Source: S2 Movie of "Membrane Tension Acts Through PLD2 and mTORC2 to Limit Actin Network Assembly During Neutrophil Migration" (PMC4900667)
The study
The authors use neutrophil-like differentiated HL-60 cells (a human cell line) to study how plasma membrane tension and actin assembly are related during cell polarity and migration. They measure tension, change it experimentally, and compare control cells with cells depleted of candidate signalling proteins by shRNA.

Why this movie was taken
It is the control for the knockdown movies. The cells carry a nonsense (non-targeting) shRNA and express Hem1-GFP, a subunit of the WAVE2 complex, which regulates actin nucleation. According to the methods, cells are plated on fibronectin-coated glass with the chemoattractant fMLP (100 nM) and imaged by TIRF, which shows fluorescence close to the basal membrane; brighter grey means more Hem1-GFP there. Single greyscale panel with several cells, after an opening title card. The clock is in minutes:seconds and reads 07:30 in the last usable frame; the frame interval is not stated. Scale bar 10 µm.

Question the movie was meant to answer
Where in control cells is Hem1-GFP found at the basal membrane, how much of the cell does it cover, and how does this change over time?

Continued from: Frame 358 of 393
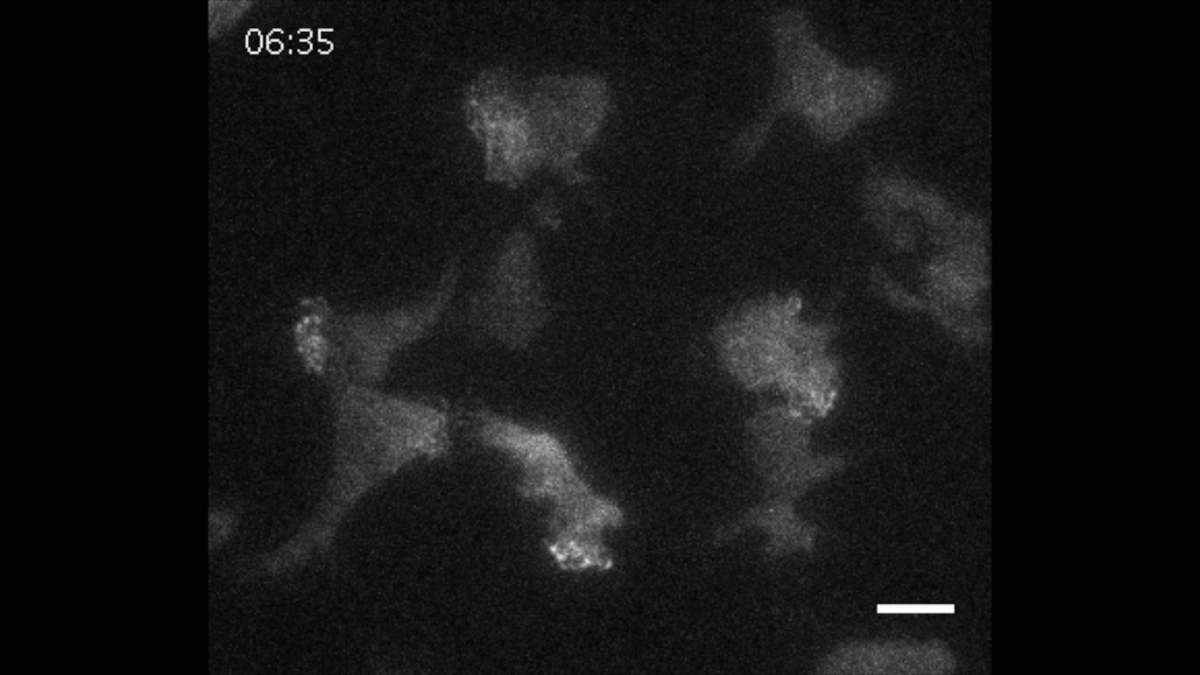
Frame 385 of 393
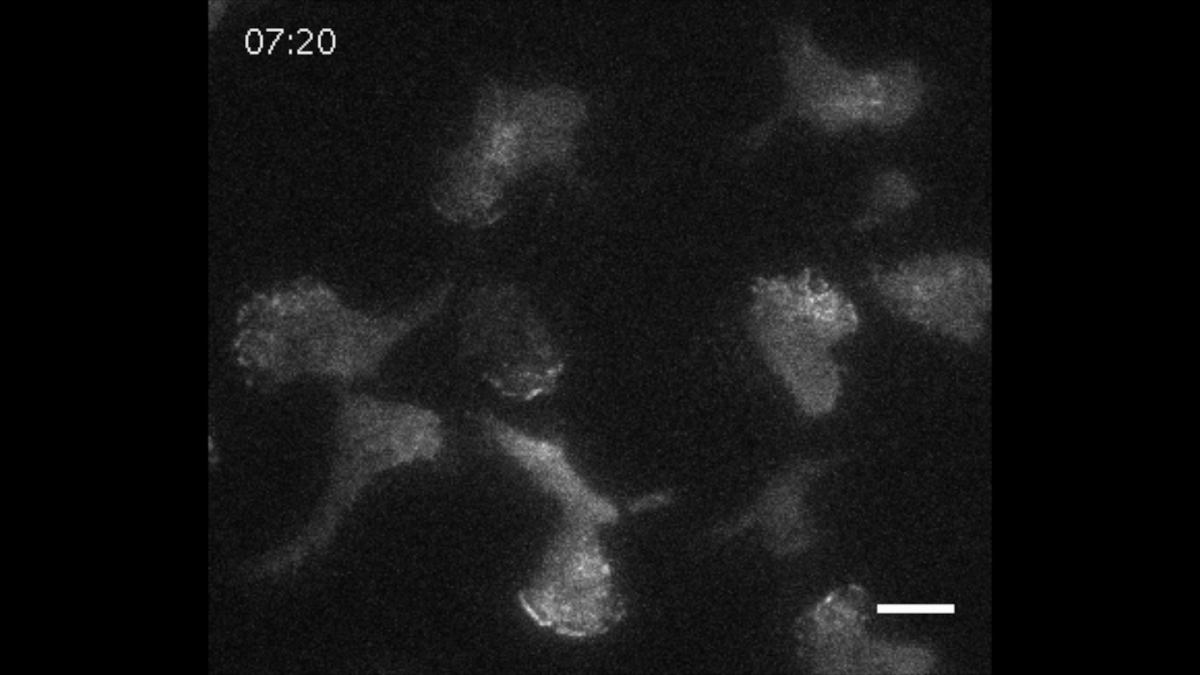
Control cells are building fronts and swapping them again, and one reverses its polarity. The cell whose lobe was pushing past its neighbour gains Hem1-GFP spots at its opposite end by 06:55–07:05, while the lobe's patch is still fading. By 07:20 the new end is densely enriched and has advanced about 3 µm, and the old front is smooth and tapered. Two fronts therefore coexist for roughly 10–20 s before one wins, compatible with competition through tension or limited WAVE2, or with contact inhibiting the first.

The spindle-shaped cell repeats the patch-to-arc sequence: its band spreads across a lobe by 06:50, sharpens into an edge arc by 07:10 and has advanced about 9 µm by 07:20, while its original body narrows as the lobe enlarges. Once-dim cells, one central and one at the lower edge, also recruit patches and protrude about 6 µm; the central one is the dimmer of the pair that had overlapped, and its front now lies at the end opposite its last patch. The cell with a small side patch spreads into a broad lobe, leaving spots mainly around its rim, probably because older sites shed WAVE2. Its neighbour stays diffuse and barely moves.

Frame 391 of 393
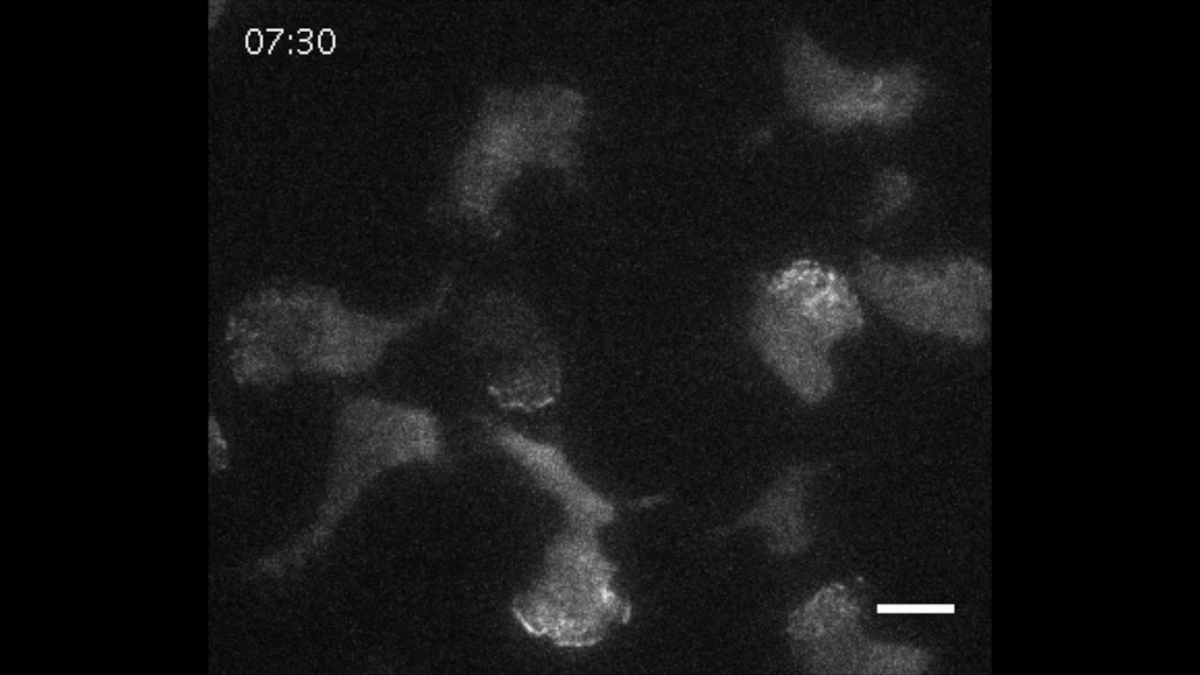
Control cells are keeping some WAVE2 fronts and dropping others to the end, with turnover visible within 10 s. The reversed cell consolidates its new polarity: Hem1-GFP spots leave one shoulder and gather into a single cap, which advances about 1.5 µm while the smooth old front draws in about 2 µm, so that end now behaves as a rear. The two sharpest arcs also move outward about 1–1.5 µm, and the larger cell broadens sideways.

Elsewhere, the uppermost cell loses its faint rim and central patch, and that end draws in by about 1.5 µm with no rival front visible. Fronts may therefore end through local inhibition as well as competition; local negative feedback on Rac at the front has been shown in HL-60 cells (PMC10553818). Lifting off the glass would look similar. The broad-lobed cell loses many of its rim spots but still creeps forward.

Across this movie, WAVE2 usually occupies one limited edge zone per cell, starting as spots and often narrowing to an arc. Tension's role remains inferred.

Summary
In neutrophils generally, chemoattractant signals recruit WAVE2 complex to the membrane, where it activates Arp2/3. The resulting branched actin pushes the edge outward and helps strip WAVE2 off (PMC8185649). These control cells repeatedly build, move and abandon such fronts, and two can be followed throughout. The uppermost cell holds a line at 00:00, loses it by about 00:30 and shrinks. It builds an arc at its former rear from 03:25, keeps it for about 1 min 45 s, then enriches the opposite side from 06:10. A second cell moves its front from its tip to a flank bud (about 02:05) and then to its original rear, where spots fill a lobe from 04:05 to 04:30 and thin out as an edge arc sharpens by 04:40. It recruits again beside a neighbour at about 05:45, and finally reverses around 06:55–07:20, with its two fronts overlapping briefly. The spindle-shaped cell follows the spots-to-arc sequence from 06:20 to 07:10. Enriched edges usually advance, linking WAVE2 to protrusion, although actin and tension were not imaged.

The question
The movie answers this clearly for location and change, and partly for coverage. Hem1-GFP is enriched mainly in one limited zone at the leading edge, as arcs or clustered spots, while the rest of the basal membrane carries dim, even signal and many cells show no enrichment (frames 121, 262, 391). Coverage is small. Arcs are thin and up to roughly 15–20 µm long. In three well-separated cells, membrane more than twice as bright as the cell body covers from almost none to about 20% of the footprint. Coverage rises when spots fill a lobe, then often shrinks toward the edge, from about 8% to 3% in one cell (frames 271–289). Zones last from tens of seconds to somewhat over two minutes, then disperse or reappear elsewhere; two in one cell coexist only briefly. Fronts off the glass would be missed, and comparison needs the knockdown movies.

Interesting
1. Fronts often start as spots or a small ring (thin cell, about 04:50 and 05:40), and several sharpen into arcs. Waves that leave inhibited membrane behind could explain this. I am confident of the sequence and moderately sure of the mechanism. In HL-60 cells without actin polymer, Hem1 still assembles, but as separate small rings (PMC8185649). Adding latrunculin just as spots fill a lobe should therefore show whether clearing and arc formation need actin.

2. Some fronts end without a visible rival. The uppermost cell shows no enrichment from about 00:30 to 03:25, and loses another front by 07:30. Local inhibition may thus act alongside competition, as optogenetic work on Rac in HL-60 cells indicates (PMC10553818). Confidence is moderate, because the front may have lifted off. Volumetric imaging with a tension reporter could separate these possibilities.

3. A dense Hem1-GFP line forms where two cells meet at 05:45 and breaks up by 06:05–06:10; one cell then pushes past. Contact may recruit WAVE2, or apposed membranes may add their signals. Confidence is low from one event. Mixing cells with differently tagged Hem1 and a membrane marker would show each cell's contribution.

